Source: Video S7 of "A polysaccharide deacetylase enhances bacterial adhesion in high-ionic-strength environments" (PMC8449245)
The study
Hirschia baltica is a marine bacterium that makes a polar adhesin called holdfast. The authors ask what HfsH, a predicted polysaccharide deacetylase, does for the holdfast, by deleting its gene and by setting its expression to different levels.

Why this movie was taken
It is one of three movies of the H. baltica hfsH deletion mutant carrying hfsH on a plasmid under a copper-inducible promoter, with 0, 50 or 250 µM CuSO4. This one is the 250 µM condition, the highest used. Induced cells were mixed with AF488-WGA, injected into a microfluidic chamber 10 µm high, left without flow for 30 min, then imaged at a flow of 1.4 µl/min. Single panel, phase contrast (grey, cells) merged with fluorescence (green, AF488-WGA, a lectin binding N-acetylglucosamine in holdfast polysaccharide). Images were taken every 20 s; the paper gives both 30 min and 1 h as total length. The file has 15 frames, with no printed clock or scale bar.

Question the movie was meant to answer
At this level of HfsH expression, how do cells and labelled holdfast material behave at the chamber surface under flow?

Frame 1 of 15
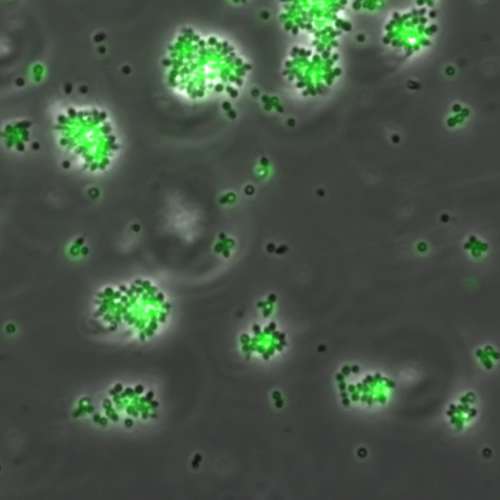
Hirschia baltica is a stalked, budding marine bacterium that sticks to surfaces with holdfast, a polysaccharide adhesin secreted at one cell pole. Cells whose holdfasts stick together form rosettes, with the adhesive poles inward and the bodies outward. HfsH is predicted to remove acetyl groups from N-acetylglucosamine in this polymer. In Caulobacter, its homologue keeps holdfast cohesive and anchored to the cell. WGA reports remaining N-acetylglucosamine, so its signal shows where holdfast lies but does not directly measure deacetylation.

Here copper drives hfsH strongly in the deletion mutant, and flow will test whether holdfast holds cells to the surface and to one another or is pulled away as loose material.

After the 30 min static incubation, much of the population is already aggregated. Large clusters of dozens of cells carry intense WGA in their interiors, with dark cell bodies projecting around the rims, as expected if holdfasts are bundled at the core. Smaller groups of three to six cells look like simple rosettes. Some single cells are labelled and others are not, perhaps because they lack exposed holdfast. Labelled material stays mostly with cells, with little sign of shed patches. One frame cannot distinguish anchored cells from resting ones, and clusters may have formed before injection. A blurred cluster lies out of focus, probably above or below the imaged surface.

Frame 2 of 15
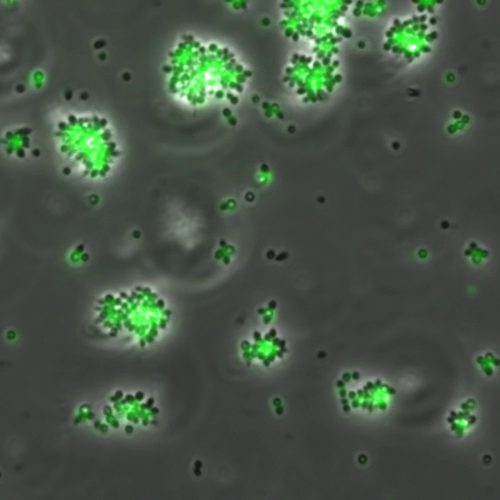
The rosettes and single cells are holding their places, which favours anchoring over simply resting on the surface, provided flow has already begun. The whole field shifts together, the blurred cluster included, so this is stage drift and not cells sliding downstream. Relative to one another, large clusters, small rosettes and isolated cells keep their spacing, and cluster outlines stay intact. One unlabelled pair turns slightly, perhaps pivoting on a single attachment point.

WGA-labelled material stays in the cluster cores and beside the same individual cells, with no visible streaming or new shed patches. The holdfast is therefore probably cohesive enough to resist being drawn out so far, consistent with active HfsH, though this frame pair alone cannot show that HfsH is the cause. Unlabelled cells stay put too, so they may have holdfast too scant to detect or stick by another means. The blurred cluster also holds its place, so it may be attached to the opposite wall.

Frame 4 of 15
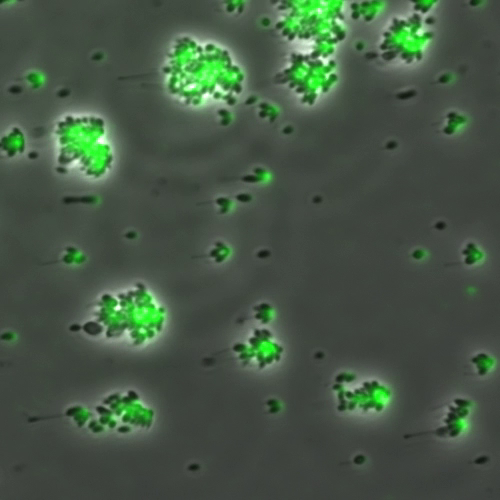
Flow now loads the cells, and their polar anchors hold. The first image of this 40 s interval catches the onset, with the long labelled cell already half lowered; by the second, cells that stood end-on, seen as round bodies or rings, have tipped over and point the same way. Most labelled cells and small rosettes keep WGA upstream, with their bodies trailing downstream. Several trail a thin stalk, sometimes with a dark tip that is probably a bud. This fits the known polarity of Hirschia, with holdfast at the pole opposite the stalk (PMC3368421). Cluster rims lean too, but their cores hold, without long WGA threads, suggesting that holdfast at this HfsH level is cohesive and firmly anchored.

A few unlabelled cells disappear while others stay, so attachment varies among them. A small, cell-free WGA patch also stays put, perhaps holdfast left on the surface. A faint, diffuse WGA patch shows in open space in the first image only, probably loose labelled material or a clump passing out of focus.

The earlier stability probably preceded effective flow, so it was weak evidence of anchoring. The blurred cluster is no longer visible; it may have been swept away or tipped out of view, and these frames do not say which.

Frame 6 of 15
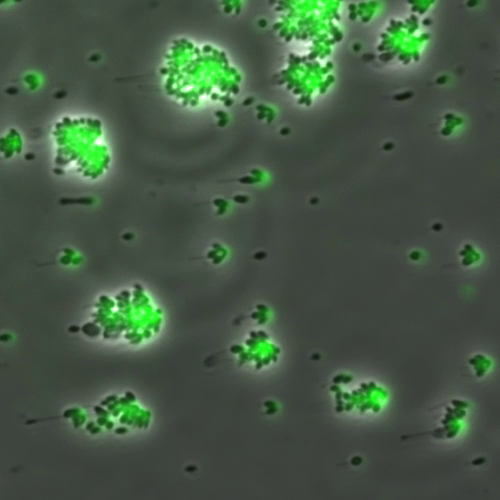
The anchors carry the flow load without visible creep. The rosettes, clusters and single cells all keep their spacing and stay tipped downstream, and their small common shift is stage drift. Holdfast that was yielding like a viscous fluid would let cells slide downstream or draw out WGA threads, and neither is seen. At this HfsH level it therefore behaves more like a cohesive, elastic glue, at least over this short interval and at this flow.

The stalks still trail downstream, and a bud-like tip beside a mid-sized rosette changes its outline slightly, probably as the free end bobs in depth. The rosette itself holds.

The unlabelled single cells also remain, so those lost at the start of flow were probably the weakly attached ones. The cell-free WGA patch keeps its place but looks fainter and more diffuse. The labelled poles soften too, so a small focus shift is likelier than holdfast dispersing.

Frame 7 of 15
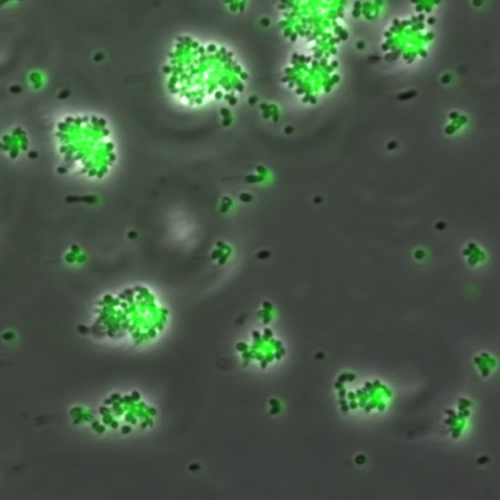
The anchored cells swing back toward upright, probably because drag has eased. Several single cells that lay downstream now look round or ring-like, the small rosettes open into rounder groups, and their WGA sits more centrally instead of on the upstream side. Trailing stalks and bud-like tips fade, as expected if they lift out of the focal plane. A focus shift may add to this, but some single cells and the long labelled cell stay lying flat, so focus alone is unlikely to explain it.

The attachment points keep their spacing after stage drift, so the bodies pivot while the holdfasts stay put. That return supports flexible, recoverable tethering, though the spring could lie in the holdfast, its cell anchor or the cell-cell packing. I see no WGA threads or newly shed patches.

The blurred cluster that dropped from view when drag began reappears in the same place, so it was not swept away. It is probably tethered well out of focus, perhaps on the opposite wall, and tips out of view under drag like the cells below it.

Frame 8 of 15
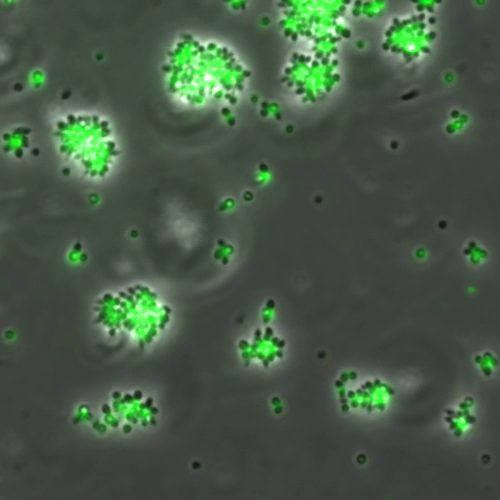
The tethered cells finish swinging upright, so drag has probably eased further. The clearest case is the long labelled cell that still lay flat: its body is now foreshortened into a small ring almost exactly where its WGA-labelled pole was, so it has pivoted about its holdfast without detaching. Other single cells also turn round or ring-like, and small rosettes open around a bright WGA core, as expected when holdfast sits beneath the bodies. Holdfast therefore seems to work as a fixed hinge, with no WGA threads drawn out.

The lone unlabelled cell just upstream of one small rosette is gone, with no WGA left behind, so it was probably weakly held. The large dark end cell beside the double-lobed cluster also leaves its position, leaving only a blurred arc by the rim, so it has probably swung up out of focus. One unlabelled rod still lies flat, perhaps attached along its side.

The cell-free WGA patch sharpens again, supporting focus rather than dispersal as the cause of its earlier fading.

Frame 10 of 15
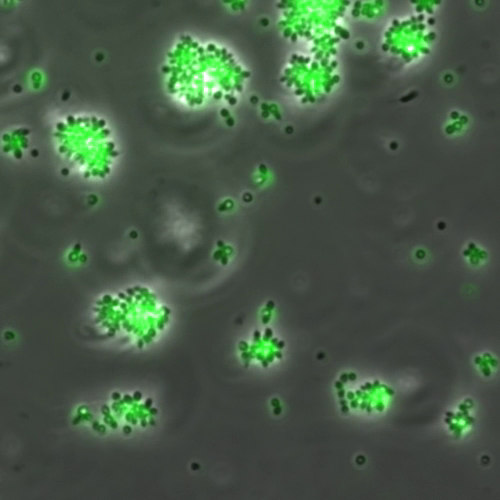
The tethered cells stay upright on their anchors, and none detaches over these 40 s. Rosettes, clusters and single cells, unlabelled ones included, move only with the small common drift. None leans downstream again, so drag is probably still low and this is a weaker test of adhesion than the earlier tipped phase.

WGA at single cells and small rosettes softens into faint haloes while their bodies sharpen into rings, and the cell-free patch spreads and fades with them. That joint change points to focus rising from the surface toward the cell bodies, rather than holdfast dissolving or being stripped; bleaching could add some dimming but would not blur the patch. It also supports holdfast lying beneath upright bodies, at about the level of the surface-bound patch. Cluster cores stay intensely labelled, probably because holdfast there extends through more depth. No WGA threads or newly shed patches appear.

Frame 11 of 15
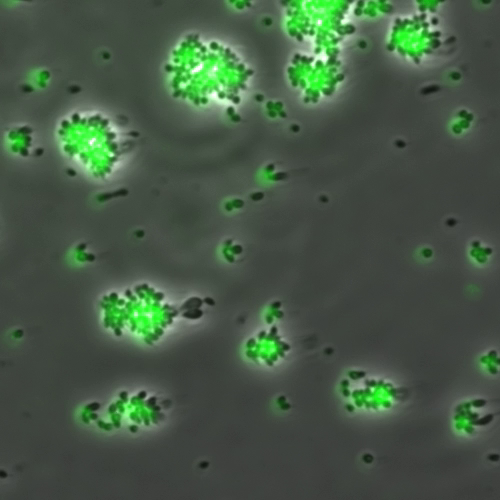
Drag has returned from the opposite direction, and within this 20 s interval the cells swing over to the other side on anchors that hold. Upright single cells and small rosettes all lean the reverse way from the first loading, so hazy WGA now lies on the side where their bodies trailed before. The long labelled cell lies flat again, but its body extends from the opposite side of its labelled pole, which stays close to its former position, and its narrowed, bud-like end trails the new way. Bodies move farther than the cell-free WGA patch drifts, which separates tipping from stage movement. The local flow has therefore probably reversed, and the holdfast acts as a hinge that carries load in either direction.

I see no clear detachments, even among unlabelled cells, so those surviving the first loading remain firmly held, without WGA threads or newly shed patches.

Stalks and large end cells stream from the opposite cluster rims to those that trailed them before, especially on the double-lobed cluster, while WGA-rich cores stay compact. The flat unlabelled rod now lies about a body length downstream, as if flipped about one end, so it is probably held at one pole and not along its side, as I suggested earlier. The blurred cluster drops from view again, as it did in the first loading.

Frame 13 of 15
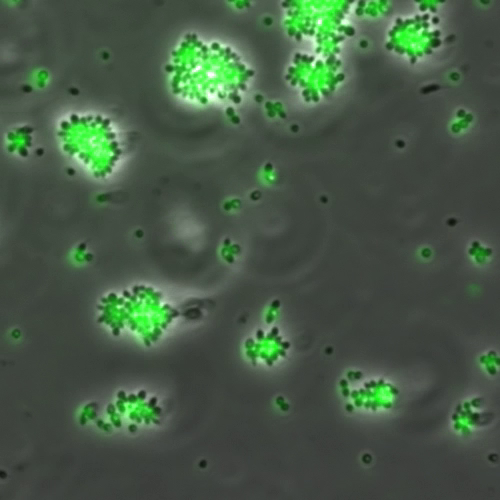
The tethered cells complete a second loading cycle, this one in the reversed direction. They stay tipped for the first 20 s, with some trailing stalks showing more clearly, then swing back toward upright within the next 20 s, as drag probably eases. Single cells become rings again and small rosettes open out. The long labelled cell is caught midway: its WGA-marked pole stays at the same place while its body blurs, as expected if the free end is lifting about a surface hinge. Completing a cycle each way with little change in spacing argues against holdfast creeping or fatiguing at this HfsH level.

One cell with a trailing stalk is no longer distinct beside its small rosette, where a bright WGA spot now shows. It has probably swung upright over its holdfast, though detachment cannot be excluded. I see no other clear losses, threads or shed patches.

The blurred cluster returns to its old place as drag eases, for the second time, so it too is probably tethered and recovers its posture when the load is lifted.

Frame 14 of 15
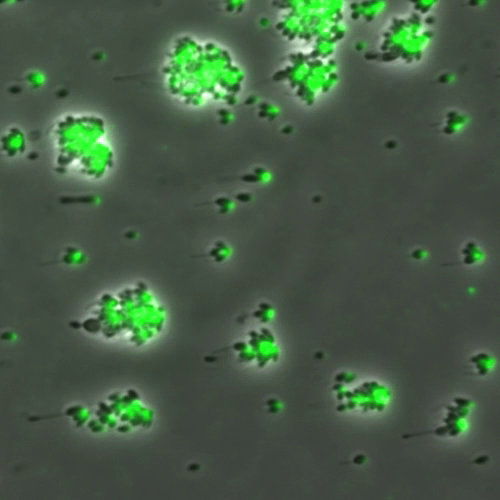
Drag reverses once more, back to the direction of the first loading, and the tethered cells swing across their anchors. The long labelled cell shows this best: its WGA-marked pole stays near the same place while its body, which extended to one side of it, now lies flat on the other. Single cells and small rosettes tip the same way, with WGA upstream and stalks, some ending in bud-like tips, trailing behind. The cell-free patch moves much less than the bodies, so this is pivoting and not stage drift. The hinge thus carries a second reversal without WGA threads. The flow is evidently not steady, and the easing just before may have been the start of this swing.

The poles are now in sharp focus, and several surviving cells that had looked unlabelled show a faint WGA signal, so they probably carry scant holdfast that defocus had hidden. The flat unlabelled rod and another unlabelled cell have disappeared, leaving no detectable WGA, so the swing probably freed cells with little or no labelled holdfast. Cluster cores hold, while the large end cell again projects from the rim of the double-lobed cluster where it trailed at first.

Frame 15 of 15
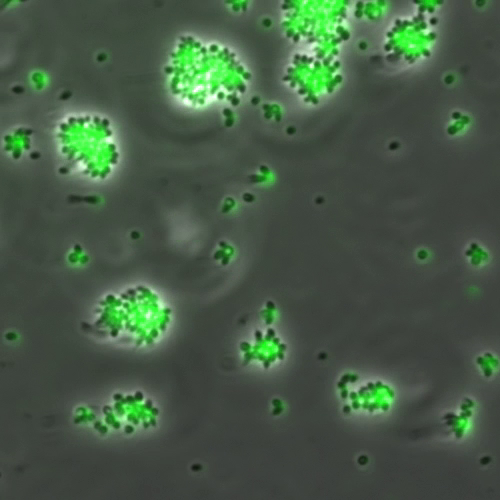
The tethered cells recover from this load too, swinging back toward upright as drag probably eases again. Single cells become round or ring-like, small rosettes open around their WGA, and most trailing stalks and buds blur or leave focus. The return is incomplete: the long labelled cell still lies on the same side, shortened and blurred at its free end, and one small rosette keeps a body trailing. The cell-free patch softens, so a rise in focus adds to the change.

Every anchored cell I can follow remains, unlabelled ones included, and cluster cores stay compact without WGA threads or newly shed patches. The blurred cluster comes back into view at its usual place, as in each earlier slack phase.

Across the movie, holdfast at this HfsH level behaves as a cohesive, surface-bound hinge through repeated loading in both directions, while the few clear losses were unlabelled cells. Attributing that strength to HfsH requires the 0 and 50 µM movies.

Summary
*H. baltica* glues one pole to a surface, or to its neighbours, with holdfast and extends a budding stalk from the other pole. After 30 min without flow (frame 1), cells sit upright singly, in small rosettes and in large clusters with WGA-rich cores. At 20 s per frame the file covers about 280 s; if it samples the full 30 min or 1 h, these times are too short. Tipping begins by 40 s and is complete by 60 s, with WGA upstream and stalks trailing (frame 6, 100 s). By 140 s the cells are upright again (frame 8).

At 200 s (frame 11) they lean the opposite way, then ease back by 240 s (frame 13). At 260 s (frame 14) they swing over to the first direction, and by 280 s (frame 15) drag is easing again. The local flow therefore probably reversed twice. Throughout, anchors kept their spacing, while several unlabelled cells were lost. A blurred cluster vanished under each load and returned to the same place in each slack phase, so it too was probably tethered, out of focus.

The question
At this induction level, labelled cells and clusters stay anchored while their bodies pivot about the WGA-marked poles. Frames 1, 6, 8, 11, 14 and 15 show this best, especially in the long labelled cell. WGA stays compact, with no threads, downstream smears or newly shed patches on the surface; one cell-free patch was there from the start and stays put, and one diffuse labelled patch passed out of focus at flow onset. The losses I could follow were unlabelled cells, mostly at first loading.

The companion movies, identified by file order as 0 and 50 µM, support a role for HfsH. At 0 µM the surface is strewn with loose WGA specks, roughly 250 to 300 labelled spots per field for most of the movie, against about 30 at 50 µM and 31 to 43 here, where nearly all are on cells. This fits Caulobacter, where cells lacking HfsH fail to attach under flow and shed holdfast fibres (PMC5362036). But both companions lose most of their cells only near frames 31 to 33 of 45, beyond the length of this file, so 250 µM cannot be ranked above 50 µM for adhesion. Fields and densities also differ, and the local flow was unsteady and unmeasured.

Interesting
1. Several cells that look unlabelled hold through loading both ways while others detach. When the poles come into sharp focus (frame 14), at least three survivors show faint WGA, whereas the cells that were lost never rose above background before they went. Scant holdfast probably separates holders from losers, though at least one survivor stays at background and most lost cells were never seen in such sharp focus. Test with a second holdfast stain, and with a holdfast-null strain under the same flow.

2. Cells return upright whenever drag eases, suggesting elastic recoil at the holdfast or its cell anchor. I am fairly sure of the return, less of its source, since brief flow reversal could also lift bodies. Test with controlled flow steps, fast imaging and graded HfsH levels.

3. Large rounded bodies appear beside some cluster rims, notably the double-lobed cluster, on opposite sides in the two lean directions (frames 6 and 11). They could be swollen buds or cells on long stalks, or ordinary cells enlarged by defocus. Enlarged, misshapen cells are also present in the 0 and 50 µM movies, so copper stress is unlikely to be the only cause. My confidence is low. Test with z-stacks, a membrane dye, and wild type with and without 250 µM copper.

